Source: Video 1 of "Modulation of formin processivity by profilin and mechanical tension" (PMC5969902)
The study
The authors use purified proteins in a microfluidic chamber, without cells, to follow individual actin filaments and measure how long formins (mDia1 or mDia2) stay bound to filament barbed ends under different biochemical and mechanical conditions.

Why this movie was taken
It illustrates one of the basic assay configurations. Spectrin-actin seeds are stuck to the coverslip, and filaments grow from them with free barbed ends in a flow running from left to right. The solution contains 1 µM rabbit muscle actin, 15% labelled with Alexa 488 (the only signal, shown in grey), and 5 µM profilin, at 100 mM KCl. The filaments are exposed to 20 nM mDia1(FH1-FH2-DAD) for 20 s, at original images 27-30. TIRF microscopy, single panel, 137 × 137 µm field, one image every 5 s. The file has 307 frames but only about 155 distinct ones, so images are probably repeated and file frame numbers may not match those of the caption. No clock or scale bar is visible in the first and last frames.

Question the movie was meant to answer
How do individual filaments behave over time before, during and after a brief exposure to formin?

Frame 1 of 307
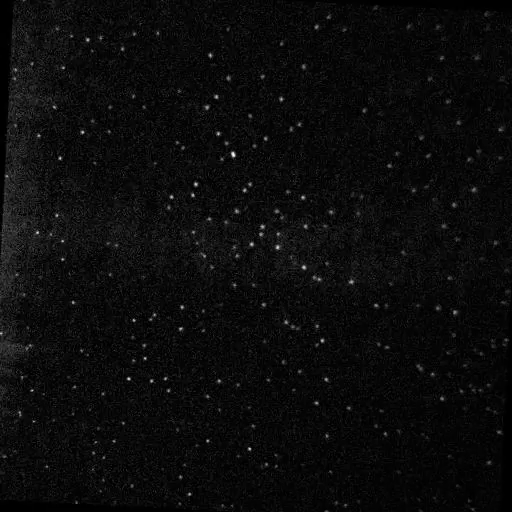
This system is a set of actin filaments rebuilt from purified parts, each tied to the glass by one end. Spectrin-actin seeds hold the slow pointed ends on the coverslip, leaving the fast-growing barbed ends free to elongate downstream as the flow aligns each filament. Profilin, in excess over actin, binds most monomers; it suppresses spontaneous nucleation and growth at pointed ends but still lets actin add to barbed ends. In a similar flow chamber, profilin-actin added to bare barbed ends at about 7 subunits per second per micromolar, and excess profilin slowed growth further [PMC3181223]. At 1 µM actin, a bare end should therefore extend by somewhat less than 20 nm per second.

The experiment will briefly offer mDia1. Its FH2 dimer encircles a barbed end and moves with it as subunits add, while its FH1 domains recruit profilin-actin. In other work this speeds elongation severalfold, to about 44 subunits per second in nearly the same actin and profilin mix [PMC4660058], so a change in growth rate can reveal when formin binds and leaves without labelling it.

For now, the system appears to be at the very start of elongation. Labelled actin forms scattered, near-diffraction-limited points with no clear flow-aligned filaments, as expected if seeds carry only very short filaments. Some points may instead be actin stuck to the glass; sustained growth will distinguish them. Formin exposure should still lie ahead, and nothing here indicates its activity.

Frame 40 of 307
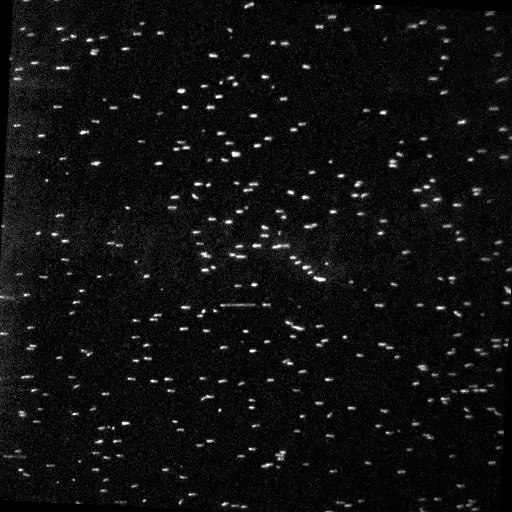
Most filaments are elongating slowly from bare barbed ends. The former points have become short rods aligned with the flow, about 2 µm long, and more seeds now carry enough labelled actin to be seen. Each image is stored twice, so about 100 s have passed; the downstream ends have advanced at only some 10-16 nm per second, as expected for profilin-actin adding to bare ends, and most points were live seeds.

One filament near the centre behaves differently. Its upstream end stays fixed while its downstream end advances steadily to about 9 µm, over 90 nm per second and roughly six times faster than its neighbours, and it is dimmer along its length. Similar faint filaments lie at the upstream edge, and one of them grew fast for only about 40 s before falling to the slow pace. Elsewhere, mDia1 with profilin speeds growth severalfold, so these filaments probably carry formin already, and the slowed one has probably lost it. The planned exposure still lies ahead, so trace formin left in the chamber could explain them. The majority still grow as bare ends, the baseline for judging the pulse.

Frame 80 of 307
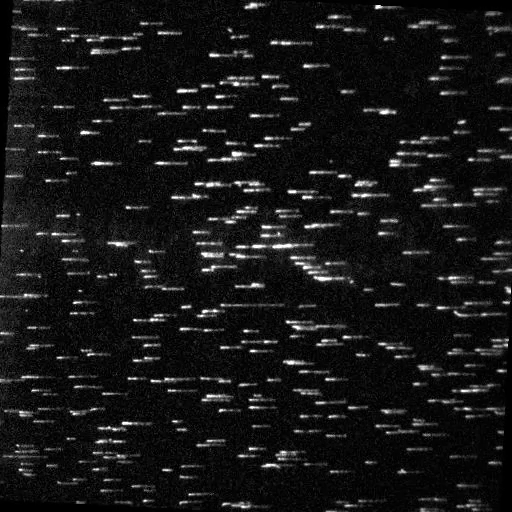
Most filaments now elongate rapidly, as expected if mDia1 captured their barbed ends during the pulse. They grew slowly to 2-3 µm until frame 51, then stopped lengthening from frame 52 to 59, when the haze of free labelled actin disappeared. Those frames are original images 27-30, exactly the stated exposure. The formin solution therefore probably contained little or no actin, letting mDia1 bind while growth paused.

Once actin and profilin returned at frame 60, roughly four-fifths of the filaments sped up, and many reached 5-7 µm within about 50 s. While fast, an end typically advances 80-105 nm, or about 30-40 subunits, per second, some six times the bare-end pace. Their new downstream segments are dimmer than the older bases, as expected if FH1-delivered profilin-actin carries less label. A minority stay short, probably because those ends missed or quickly lost formin, or are blocked.

The early fast filament stalled during the pulse like the others and then resumed at about 90 nm per second, strengthening the idea that it already carried formin. Continued fast growth after the pulse suggests that mDia1 stays bound processively.

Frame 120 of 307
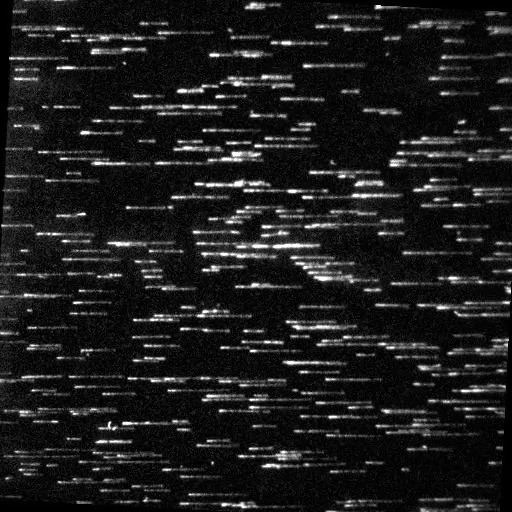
Many filaments still carry mDia1 at their barbed ends, but the population is splitting as other ends apparently lose it. Over about 100 s the fastest filaments add 9-10 µm, or roughly 90-100 nm per second, so a single formin can guide thousands of subunits without resupply. Others drop abruptly to the bare-end pace, adding only about 15 nm per second from then on; total gains of 3-4 µm mix fast and slow growth. Their earlier fast growth makes mDia1 dissociation more likely than failed capture. Ends slow individually rather than together, as expected for random single-molecule release rather than falling actin supply. Many downstream segments laid down after slowing look brighter, as if bare-end growth incorporates more labelled actin.

A few ends do something else: they stop completely. Three filaments near or upstream of the centre stand still for roughly 30-60 s and then resume at full speed while neighbours keep growing. No formin is being supplied, so the same mDia1 probably stayed bound through the arrest. Stalling is therefore not the same as release.

The long early fast filament near the centre slows to about the bare-end pace near frame 84, then is lost abruptly at frame 118. A spot reappears at its base by frame 120, so it was probably cut close to the seed rather than pulled off the glass. A few shorter filaments also disappear.

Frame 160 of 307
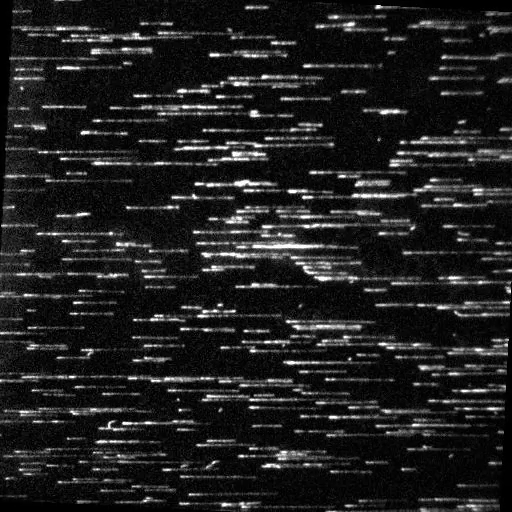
Fewer filaments still carry mDia1, and their speeds now fall into two clear classes. The fast ones add about 9-10 µm over roughly 100 s. Several reach 20-25 µm, so one formin dimer has probably stayed on while some 7,000-8,000 subunits added. Many others gain only 1.3-1.7 µm, or about 15 nm per second, close to growth before the pulse. Gains of about 5 µm suggest a change partway through. Fast and slow filaments lie side by side, so actin supply cannot explain the difference.

Arrest adds a third state. Two upstream filaments that had stopped completely, one for about 90 s and one for about 60 s or more, restart near frames 136-142 at fast speed; the longer-stalled one then slows to the bare-end pace by about frame 156. Another stalled end restarts directly at the slow pace, as if its formin left during the stall. Pauses of this kind are easily mistaken for release if an end is watched too briefly.

Several filaments vanish, and at least one abruptly loses its downstream half while its base stays put; another is cut down to its base and soon grows again from the same place at the slow pace. Breakage, perhaps light-induced, fits better than depolymerization, since neighbours keep growing. A break also removes any formin at the end, so it must not be counted as dissociation.

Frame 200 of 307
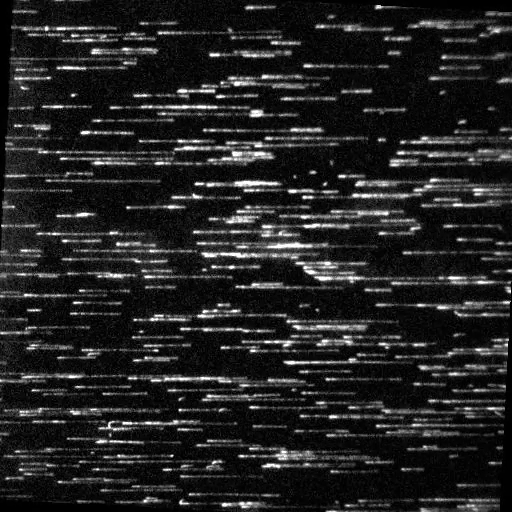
Only a minority of filaments still carry mDia1, and those ends grow as fast as before. Several add 8-10 µm over roughly 100 s, while many neighbours add only 1-2 µm. In one adjacent pair starting at nearly the same position, one filament gains about 9 µm and the other about 1 µm, so a property of each end, not local actin supply, sets the speed. One faint filament upstream now reaches about 30 µm, so a single formin has probably stayed bound through about 10,000 additions. Gains of 3-7 µm fit release during the interval, but pausing also contributes.

One filament shows that slowing can be reversed. After more than 150 s of slow growth and then complete arrest, it restarts near frame 164 at about the full formin speed. Its original mDia1 may have sat in a stalled state, or a stray formin shed from elsewhere may have rebound; without labelled formin the two cannot be separated.

Breakage continues to remove filaments from observation. One slow filament on the downstream side is reduced to a spot at its base, and a long one near the centre disappears late and abruptly, apparently leaving a similar spot. These remnants suggest cutting near the seed rather than detachment; such losses must be censored when estimating formin residence time.

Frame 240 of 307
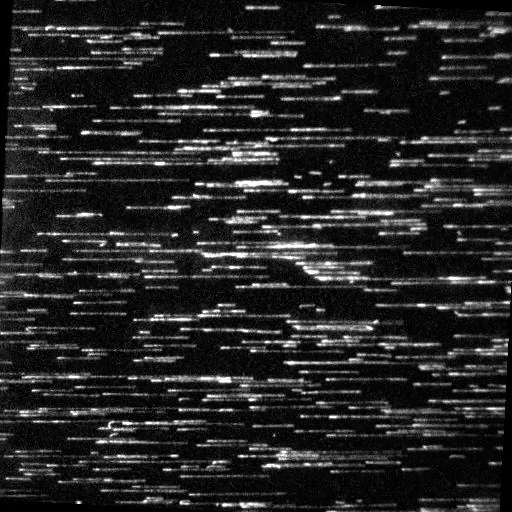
Bare-end growth now dominates, because most of the filaments that sped up have probably lost their mDia1 and none is resupplied. Most neighbours add only 1.2-1.8 µm over roughly 100 s, while a few gain 7-8 µm. The faint upstream filament reaches about 38 µm, so one formin has probably persisted through some 13,000 additions. The top gains are a little smaller than before, which could reflect late release or brief arrests. Gains near 4 µm again suggest release partway through.

The remnants help explain breakage. Several small spots near the centre lengthen into rods of about 2-3 µm, at the bare-end pace. Their anchored actin therefore still has a growing barbed end, and any formin on a severed piece would have washed away with it. This supports cutting near the seed and shows why slow growth after breakage must not be scored as dissociation. Losses continue: one filament near the centre is reduced to a spot at its base, and another farther downstream largely disappears.

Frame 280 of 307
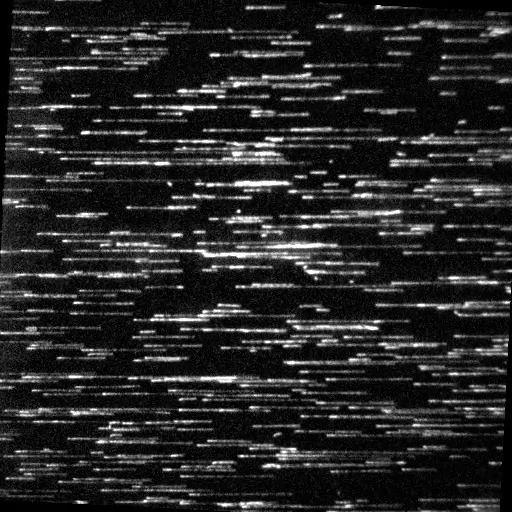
Nearly all ends now grow as bare barbed ends, so few mDia1 dimers from the pulse probably remain. Most filaments, from short rods to strands over 20 µm long, add about 1.3-1.8 µm over roughly 100 s. This uniform pace is close to the level before the pulse, so the actin supply seems unchanged and slowing mainly reflects loss of formin. The long, faint upstream filament runs on at formin speed to about 41 µm, then slows sharply near frame 250. Its formin has probably left at last, after more than 450 s and some 14,000 additions since the pulse. Near the centre, at least one faint tip still appears to advance several micrometres, consistent with a surviving formin.

Breakage continues. Near the centre, one filament abruptly shrinks to a spot late in the interval, another in the stepped cluster breaks down to small remnants, and a third disappears. Older remnants lengthen at the bare-end pace, again showing live anchored barbed ends. Because long-lived formins are now rare, each such loss could matter to the late survival estimate.

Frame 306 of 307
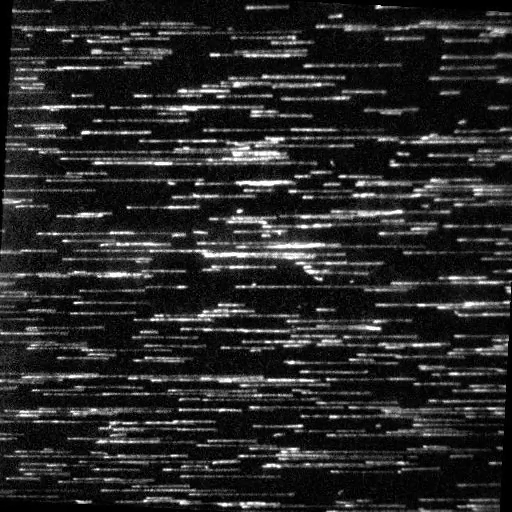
Almost every filament now grows as a bare barbed end, so the effect of the 20 s mDia1 pulse has essentially run its course. Over roughly 65 s, short rods and long filaments alike add about 0.8-1.2 µm, or 12-18 nm per second, the same slow pace as in the last interval. Near the centre, one faint tip may advance about 3 µm, faster than its neighbours but slower than full formin-driven growth. This could mean late release, though overlapping filaments make it uncertain.

Breakage now changes the population more than formin release does. Near the centre, a filament roughly 10 µm long is abruptly lost, apparently leaving a spot near its base. Just downstream, a long double-brightness strand dims as one of its overlapping filaments disappears, and a short filament vanishes between them.

Taken together, a brief exposure switches individual ends to fast growth, and most end up in slow growth, probably when their formin leaves. Some stall or slow on the way and then run fast again, so an end's lasting switch, not its first stop, is the better sign of release. The distribution of those switch times, censored for breakage, gives an estimate of mDia1's residence time.

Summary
Surface-anchored spectrin-actin seeds leave barbed ends free to elongate from profilin-actin, with flow aligning the filaments. Each image is stored twice, so two file frames span 5 s. From 0 to about 130 s, seeds seen first as points grew into rods 2-3 µm long at a bare-end pace of some 10-16 nm/s, although a few fast, faint filaments appeared early. At file frames 52-59 (original images 27-30), the haze of free labelled actin disappeared and growth stopped, exactly matching the stated mDia1 exposure. Once actin returned, roughly four-fifths of filaments sped up, growing at about 80-105 nm/s, compared with about 15 nm/s for slow ends. This fits an FH2 dimer remaining on the moving end while FH1 domains deliver profilin-actin. Ends then slowed one by one, probably as formin left, while neighbours stayed fast. Among 84 ends that could be followed, half had left fast growth for good about 130 s after the pulse. Some ends stopped or slowed and later ran fast again. By 600 s slow growth dominated, and by 765 s almost every end was slow. Throughout, breakage removed filaments from observation. Individual formins probably guided thousands of additions, about 14,000 in one case, but the label shows actin only, so their presence is inferred from speed.

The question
The movie answers this largely. Before exposure most filaments grow slowly (frames 1-51); growth stops at frames 52-59; afterwards most grow about six times faster (frames 60-80). Fast and slow filaments then coexist side by side (frames 80-200), and slow growth takes over (frames 240-306). Because neighbours share the same actin, asynchronous slowing supports loss of formin from individual ends. The loss is not always a clean one-way step: several ends stalled for 30-90 s and resumed fast growth, and at least two sped up again after more than 100 s of slow growth or arrest. The half-time of about two minutes is therefore only a rough estimate; a proper residence time needs each filament's last switch, with broken and overlapping filaments censored. Without labelled formin or a no-formin control, release, long pauses and rebinding cannot be fully separated.

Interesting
1. A few filaments grew fast and faint before the pulse, one reaching about 9 µm by frame 40 at over 90 nm/s; another slowed again within about 40 s. Trace formin in the chamber is likely; confidence is moderate. Repeating the assay in a fresh chamber never exposed to formin would test this.

2. Some ends stopped completely and then resumed at formin speed, with growing neighbours alongside. An mDia1-bound end held by capping protein likewise pauses and restarts with the same formin [PMC4660058], but no capping protein was added here. Pauses were not seen in an earlier study of filaments elongating from seeds in flow [PMC3181223]. A stalled formin, a contaminant or a tip briefly stuck to the glass are all possible; confidence is high for the pauses, low for the cause. Labelled mDia1 would show whether it stays on, and a no-formin run whether bare ends stall.

3. Fast-grown segments are about half as bright as older bases and usually somewhat dimmer than slow segments laid down later. In six of seven seeds that regrew slowly after a break, the new actin was also brighter than the fast-grown actin it replaced. FH1-delivered profilin-actin may discriminate against labelled monomers; confidence is moderate, since brightness also varies with height above the glass. Changing the label site or profilin concentration would test it. If confirmed, brightness would record where formin left.

4. Filaments broke, often near the seed, and anchored remnants regrew at the bare-end pace. Flow tension is greatest at the anchor [PMC7109186], and light damage could add to it. In the paper's Video 2, mostly unlabelled filaments imaged only every 120 s largely stayed intact for tens of minutes, which fits light damage, although label, actin and salt also differ. Confidence is high for breakage, low for the cause. Varying illumination and flow separately would distinguish these. Length-dependent breakage would remove fast filaments preferentially and could bias survival estimates.

